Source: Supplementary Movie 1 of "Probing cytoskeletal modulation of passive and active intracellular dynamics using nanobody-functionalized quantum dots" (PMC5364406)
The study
The authors deliver quantum dots (QDs, small bright fluorescent particles) into living COS-7 cells (monkey kidney line) by electroporation, and track them to learn how the cytoskeleton affects passive and motor-driven movement in the cytoplasm.

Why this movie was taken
It is part of the basic description of passive QD movement, using QDs not targeted to any motor protein (QD625-streptavidin, Stokes radius 14.4 nm). The cell also expresses GFP-actin; no drug treatment is mentioned. Single small field, widefield stream recording, one frame every 2.4 ms, 66 frames, clock 0.0 to 156.0 ms, played 42x slowed down. Scale bar 2 µm. The bright spots on the dark grey background are QDs; the GFP-actin signal does not appear to be shown. Coloured circles and any coloured lines are tracking overlays, not fluorescence; the meaning of their colours is not stated. QDs may blink.

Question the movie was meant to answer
How do individual QDs move inside the cell on a millisecond timescale, and does their movement differ from one particle to another?

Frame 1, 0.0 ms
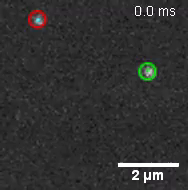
The system is the cytoplasm of a living COS-7 cell, a crowded fluid of proteins and ribosomes threaded by actin filaments, microtubules, intermediate filaments and membranes. Into it the authors have electroporated streptavidin-coated quantum dots with a 14.4 nm Stokes radius, comparable in size to a ribosome. These QDs carry no motor-binding nanobody, so thermal collisions should dominate their movement, perhaps with some contribution from forces that stir the cytoskeleton. In water a particle this size would diffuse at roughly 20 µm²/s. Even if the cytoplasm slowed it several-fold, a free QD could cover a few tenths of a micrometre in one 2.4 ms frame, whereas one caught in a dense meshwork or stuck to a structure would barely move. The recording therefore asks whether identical probes share one mobility or split into freer and more confined ones.

At time zero two QDs are detected, about 4 µm apart, each a compact spot whose width is set by optics rather than by the particle's true size. Neither can yet be called mobile or trapped, because a single position carries no dynamics. The actin network is not shown, so whether either QD lies within dense actin cannot be judged; the circles merely mark tracked particles.

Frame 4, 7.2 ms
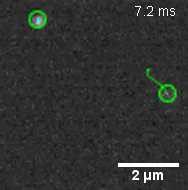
The two QDs already show very different mobilities. One diffuses rapidly through the fluid cytoplasm, moving roughly 0.1, 0.6 and 0.3 µm in successive 2.4 ms steps and ending about 1 µm from its start. A motor walking at about 1 µm/s would carry cargo only some 7 nm in that time, so thermal motion is the likely driver. The steps correspond to a diffusion coefficient of order 10 µm²/s, close to that expected in water, but three steps are too few to measure slowing by the cytoplasm. They share a rough heading, which a random walk can produce by chance.

The other QD stays put within roughly the localization error, so something probably holds it: binding to a filament or membrane, or trapping in a tight mesh. The mobile QD's fainter spot could reflect defocus, motion blur or blinking. Both circles change colour, so their colour does not label mobility class.

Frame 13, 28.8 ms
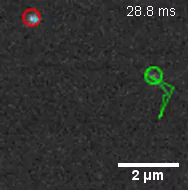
The free QD keeps wandering and reverses its heading, as expected for thermal diffusion. It travels about 0.7 µm one way, makes little net progress between 14.4 and 19.2 ms, then turns back to end roughly 0.3 µm from its starting point despite a path of about 3 µm, so the early shared heading was indeed chance. The apparent diffusion coefficient is now roughly 15 to 25 µm²/s, close to the value in water, though still uncertain. This probe is apparently slipping through cytosol-filled spaces larger than itself. The slow stretch may be chance or a brief obstruction.

At 21.6 ms this QD is undetected, probably through blinking or defocus. It reappears 1.1 µm away at 24.0 ms, a long jump that could also be a different QD joined to the track.

The other QD holds still until about 19 ms, then shifts by 0.15 to 0.2 µm. This weakens the earlier idea of rigid attachment: it may be loosely caged or tethered to something that moves.

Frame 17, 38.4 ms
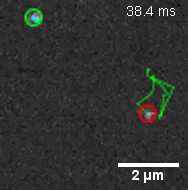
The free QD makes another fast excursion through the cytosol, ending about 1.3 µm from its 28.8 ms position after a path of roughly 1.6 µm. Its four steps of about 0.5, 0.2, 0.5 and 0.5 µm again give an apparent diffusion coefficient near 18 µm²/s, so nothing yet suggests trapping. The first three steps share a rough heading and the last swings back sideways, which thermal motion readily produces. It returns to within about 0.4 µm of its earlier far point by a different path, arguing against travel along one fixed track or channel.

This QD is faint until 36.0 ms, then brighter and tighter at 38.4 ms. Diffusion toward the focal plane could explain this, since it should also wander about 0.6 µm in depth over 9.6 ms; recovery from blinking is an alternative.

The other QD shifts by only about 0.06 µm, near localization error. Its earlier displacement has not developed into escape, so tethering or tight caging remains likely.

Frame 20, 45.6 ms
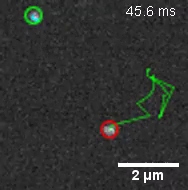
The cytosol-borne QD probably makes another large thermal excursion, but its identity is less secure here. It shifts only about 0.1 µm by 40.8 ms, is then placed some 1.3 µm away at 43.2 ms, where almost no signal rises above background, and appears there brightly at 45.6 ms, about 0.2 µm further on.

With D near 18 µm²/s, a typical 2.4 ms step is about 0.4 µm, so a single 1.3 µm step would be very rare. Ignoring the dim position leaves about 1.4 µm in 4.8 ms, still improbable but less extreme. A QD that blinked or left focus while diffusing could produce this, or a second QD may have entered focus and been joined to the track. A motor is far too slow to explain it. This jump should therefore not be used to raise the estimate of D.

The other QD shifts by about 0.06 µm and then holds still, so it remains tethered or tightly caged.

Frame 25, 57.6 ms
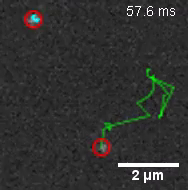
The more mobile QD slows for about 10 ms and then makes another large step, as though its cytosolic surroundings briefly hindered it. From 45.6 to 55.2 ms it takes four steps of only 0.14 to 0.2 µm, for a net shift of about 0.2 µm, giving an apparent diffusion coefficient of 3 µm²/s or less. Four consecutive steps this short would be uncommon at 18 µm²/s. This makes temporary caging or weak, reversible binding more plausible, for this stretch and for the earlier slow one. The 0.6 µm step at 57.6 ms is ordinary for free diffusion and probably marks release, but one step cannot establish that. Because the track's identity became doubtful at 43.2 ms, a second, slower QD could also explain the pause. Dimming after 48.0 ms fits movement out of focus or partial blinking.

The other QD shifts by about 0.12 µm in small increments, still consistent with a loose tether or cage.

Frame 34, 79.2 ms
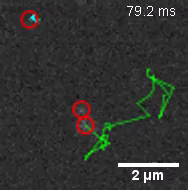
The more mobile QD is again diffusing freely through the cytosol, so the earlier slow stretch was temporary rather than lasting capture. At 60.0 ms it shows as two compact spots about 0.45 µm apart: a bright one at its 57.6 ms position and a dimmer one where the single spot lies by 62.4 ms. One QD that moved part-way through the exposure explains this most simply, although a second QD entering focus is possible. It then barely shifts, jumps about 1 µm by 67.2 ms, returns 0.75 µm over 4.8 ms, slows, and steps 0.6 µm at 79.2 ms. These displacements give an apparent D of roughly 15 to 25 µm²/s, the lower value without the 1 µm jump, which would be rare at 18 µm²/s. At 64.8 ms the signal is faint, with a haze beside it on the side of the next position, so the start of that jump may be misplaced. The back-and-forth path brings no steady progress, as expected without a motor.

At 79.2 ms the signal is double again, as two dim spots about 0.55 µm apart. Blur of one fast QD is again the simplest reading, but a second QD would make the track's identity uncertain.

The other QD stays local. It nearly loses its signal at 79.2 ms, probably by blinking, so its apparent 0.1 µm shift there is unreliable.

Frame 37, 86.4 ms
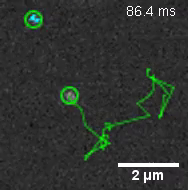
The mobile QD keeps diffusing quickly through the cytosol, then takes a short step. Its first two steps are each about 0.5 µm and the third only about 0.14 µm, for a net shift of roughly 1.1 µm. The apparent D is near 20 µm²/s, in line with earlier estimates. One short step is ordinary for a random walk, so this is not yet evidence of renewed caging.

The double detection at 79.2 ms resolves to one spot at 81.6 ms, almost exactly where the extra spot had been. The double spot at 60.0 ms resolved the same way, which favours one QD moving during the exposure and spreading its light over both places. A second QD that was already there while the first blinked or left focus remains possible, in which case the first 0.5 µm step is a linking artefact. The spot is clearer by 84.0 to 86.4 ms, perhaps through better focus or less blur.

The other QD stays very dim throughout, probably in a long blink or rapid flickering. Its detections return about 0.14 µm onto its earlier cluster of positions, which fits a loose tether or cage, but with so little light they are weak evidence on their own.

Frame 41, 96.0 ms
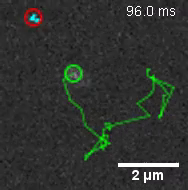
The more mobile QD is briefly slowed in the cytosol and then moves freely again. After the short step ending at 86.4 ms it moves only about 0.1 µm and then hardly at all by 91.2 ms, which makes three short steps in a row. That would be rare at a steady 18 µm²/s, so the short step I treated as ordinary now looks like the start of a slowdown of about 7 ms, resembling the one after 45.6 ms. Transient caging in the meshwork or a weak, reversible contact could cause it.

By 96.0 ms the QD is about 0.65 µm away, an ordinary displacement for free diffusion over 4.8 ms. At 93.6 ms its signal is weak and spread toward the next position, as motion blur would leave it, though blinking or defocus may add to this; that intermediate position is insecure. A faint haze beside it at 96.0 ms may be blur or another out-of-focus QD.

The other QD remains as dim as it became at 79.2 ms. Its detections shift by at most about 0.1 µm per frame and stay in the same place, so nothing suggests that it has escaped.

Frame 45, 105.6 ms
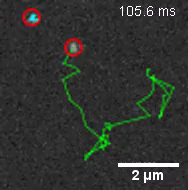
The mobile QD keeps diffusing through the cytosol, with no sign of renewed caging. It takes two steps of about 0.2 µm, then roughly 0.4 and 0.6 µm, for an apparent D near 17 µm²/s, in line with earlier estimates. The net shift of about 0.85 µm in 9.6 ms equals some 90 µm/s, far beyond any cytoskeletal motor, so the recent run in one general direction is better read as chance than as transport. The spot is visible but modest at 98.4 and 100.8 ms and barely above background at 103.2 ms, so only that last position is insecure. It is compact and brighter at 105.6 ms, probably after returning to focus or recovering from a blink.

A lone detection about 2 µm away at 100.8 ms shows no clear spot and is probably noise.

The other QD shifts by only about 0.06 µm and remains held. It stays very dim until about 100.8 ms and then partly brightens in the same place, as expected if its dimming was blinking rather than departure. The mobile QD now moves freely within about 1.7 µm of it, suggesting that whatever restrains the held particle acts locally.

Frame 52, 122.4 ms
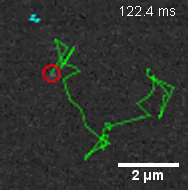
The more mobile QD is briefly held in the cytosol, then diffuses freely again. It moves less than 0.1 µm between 105.6 and 110.4 ms, a pair of short steps that would be uncommon at 18 µm²/s. With the earlier slow stretches, this keeps transient caging or weak binding plausible, though blinking and linking errors leave it unproven. Release is abrupt: at 112.8 ms the QD is about 0.7 µm away as a bright, compact spot, so this displacement is secure and fits free diffusion.

It then shifts about 0.2 µm on a weak signal, and steps of roughly 0.75, 0.5 and 1.0 µm follow, doubling back in support of chance over transport. Apparent D over the interval is about 34 µm²/s, or 23 without the improbable, dim last step. The signal is weak again at 115.2, 120.0 and 122.4 ms, through motion blur, defocus or blinking, so the later path is less certain than the release.

It passes within about 1 µm of the held QD, whose detections still shift only about 0.05 µm, so the restraint is local. The held QD dims again from 115.2 ms and goes undetected at 122.4 ms. A renewed blink is most likely, because it has already dimmed and recovered in place.

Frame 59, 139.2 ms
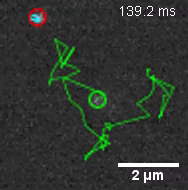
The blink explanation for the held QD is supported: it stays dark for several frames, shows clearly at 129.6 and 132.0 ms, is dark again at 134.4 and 136.8 ms, and returns at 139.2 ms. Each time it reappears within its earlier cluster of positions, about 0.14 µm apart, so its restraint apparently persists through the dark intervals.

The more mobile QD continues its irregular movement through the cytosol. It takes steps of roughly 0.35, 0.15 and 0.4 µm, goes undetected at 132.0 ms, is next placed about 1.3 µm away at 134.4 ms, then moves only 0.1 and 0.25 µm. The displacement across the gap would be rare at 18 µm²/s, even over two frames. The spot is clear again at 134.4 ms, so a real QD is there, but without a link through the dark frame it may be a different one. The other five steps suggest a D near 8 µm²/s, below earlier estimates. Local hindrance could explain this, but chance could too. Including the doubtful jump would raise the estimate to about 30 µm²/s.

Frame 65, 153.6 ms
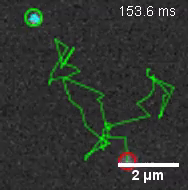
The more mobile QD again diffuses rapidly through the cytosol. A small step and a near-pause are followed by steps of roughly 0.5, 0.5, 0.5 and 0.75 µm. Apparent D is near 24 µm²/s, or 18 without the last and longest step, so the lower value before 139.2 ms was probably chance or brief hindrance. The net shift of about 2.2 µm in 14.4 ms is unusually long for D near 18, but far too fast for a motor.

At 144.0 ms two spots lie 0.5 µm apart, the farther one close to the QD's next position. This repeats the pattern of 60.0 and 79.2 ms, and at 151.2 ms some light again extends toward the next position. A single QD moving during the exposure is therefore favoured, though a second QD remains possible. The track then crosses, without a pause, the area where it slowed after 45.6 ms, so any obstacle there was transient, at another depth, or easily bypassed.

The other QD, bright again, drifts only about 0.12 µm and is still held. Mobility thus differs strongly between these two probes, within limits set by uncertain linking.

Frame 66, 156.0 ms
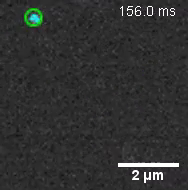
The freely diffusing QD is no longer detected, while the held QD stays visible and moves less than the localization error. The loss does not show that the mobile probe was captured or left the cell. Its spot was still clear at 153.6 ms, and now only a faint, broad haze remains about 0.3 µm from that position. At D near 18 µm²/s a QD would typically shift about 0.3 µm in depth per frame, so it probably moved out of focus; a blink is a weaker alternative, and the haze is close to noise. Its path disappears from the display with it, most likely because the track has ended.

Over the recording, the mobile track ranged across roughly 4 µm in each direction, in keeping with the 3 µm or so expected for free diffusion at that D. The held QD remained within a few tenths of a micrometre. Nominally identical probes thus met very different local conditions: one moved through cytosol with possible brief hindrance, the other was probably tethered or tightly caged. With two tracks, one of uncertain identity, the movie cannot say how common each state is or whether actin causes the restraint.

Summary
The cytoplasm of this COS-7 cell combines fluid cytosol with filaments and membranes, so a ribosome-sized QD without a motor can diffuse freely or be restrained locally. Both behaviours appear within 7.2 ms. The mobile QD steps about 0.1 to 0.6 µm per 2.4 ms frame at first and reverses repeatedly. It wanders over roughly 4 µm in each direction by 153.6 ms, with an apparent diffusion coefficient of about 21 µm²/s from all single-frame steps, or 16 without the three longest jumps. Its displacements are far too fast for motor transport. It takes short steps at 45.6 to 55.2, about 84 to 91 and 105.6 to 110.4 ms, the last ending in an abrupt 0.7 µm step, and is undetected at 156.0 ms, probably through defocus. The other QD stays within a few tenths of a micrometre. It shifts slightly after 19 ms, dims strongly from 79.2 ms with a partial recovery near 105 to 113 ms, is dark at 122.4 to 127.2 and 134.4 to 136.8 ms, and returns to the same place, so it is probably a blinking QD that is tethered or tightly caged.

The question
The movie answers this partly. It shows clearly that two nominally identical QDs differ in mobility: one wanders over micrometres while the other stays local, as the frames at 0.0, 38.4, 86.4 and 112.8 ms show. The held QD's persistence is confirmed at 156.0 ms. The companion recording of the same study shows the same contrast, with a held QD beside mobile ones. The mobile QD's irregular, reversing path fits thermal diffusion. At 60.0, 79.2 and 144.0 ms it appears double, at its earlier and next positions, which supports one QD moving during the exposure. Its exact diffusion coefficient is less certain, because improbable jumps (43.2, 67.2, 122.4 and across the dark frame at 132.0 ms) may join different QDs. Two tracks cannot give the proportion of each state, and without visible actin the movie cannot show what holds the slow one.

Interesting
First, the mobile QD diffuses at close to the rate expected in water. In HeLa cells, peptide-coated nanoparticles of 14 nm nominal radius were measured at only about 1.3 µm²/s in the cytosol [PMC13656738], so this QD is roughly ten times faster. Cytosol-filled spaces here may be unusually wide and fluid, or the methods and coatings may differ. Confidence is moderate, because linking errors could inflate the estimate. Sparser QDs, stroboscopic excitation and several probe sizes would test it.

Second, short steps are too frequent for one simple diffusion rate: about 32% are below 0.15 µm, where 13 to 15% are expected at 18 to 21 µm²/s. Mobility may therefore switch within one particle, through brief caging or weak binding. However, short steps do not follow one another more often than chance, so the 5 to 10 ms slow episodes are not established, and a second QD or linking errors could contribute. Confidence is low. In fission yeast, 40 nm particles differ up to 400-fold in apparent diffusion coefficient [PMC10027447], so strong local variation is plausible. Many tracks, with and without actin disruption or altered QD coating, would test it.

Third, the held QD shifts slightly yet keeps its place through dim and dark intervals. A flexible tether, a cage or a vesicle around it could explain this. Restraint is fairly certain, its cause unknown. Longer tracking against fixed-cell localization error, imaged with actin, microtubule and endosome markers, would distinguish these.

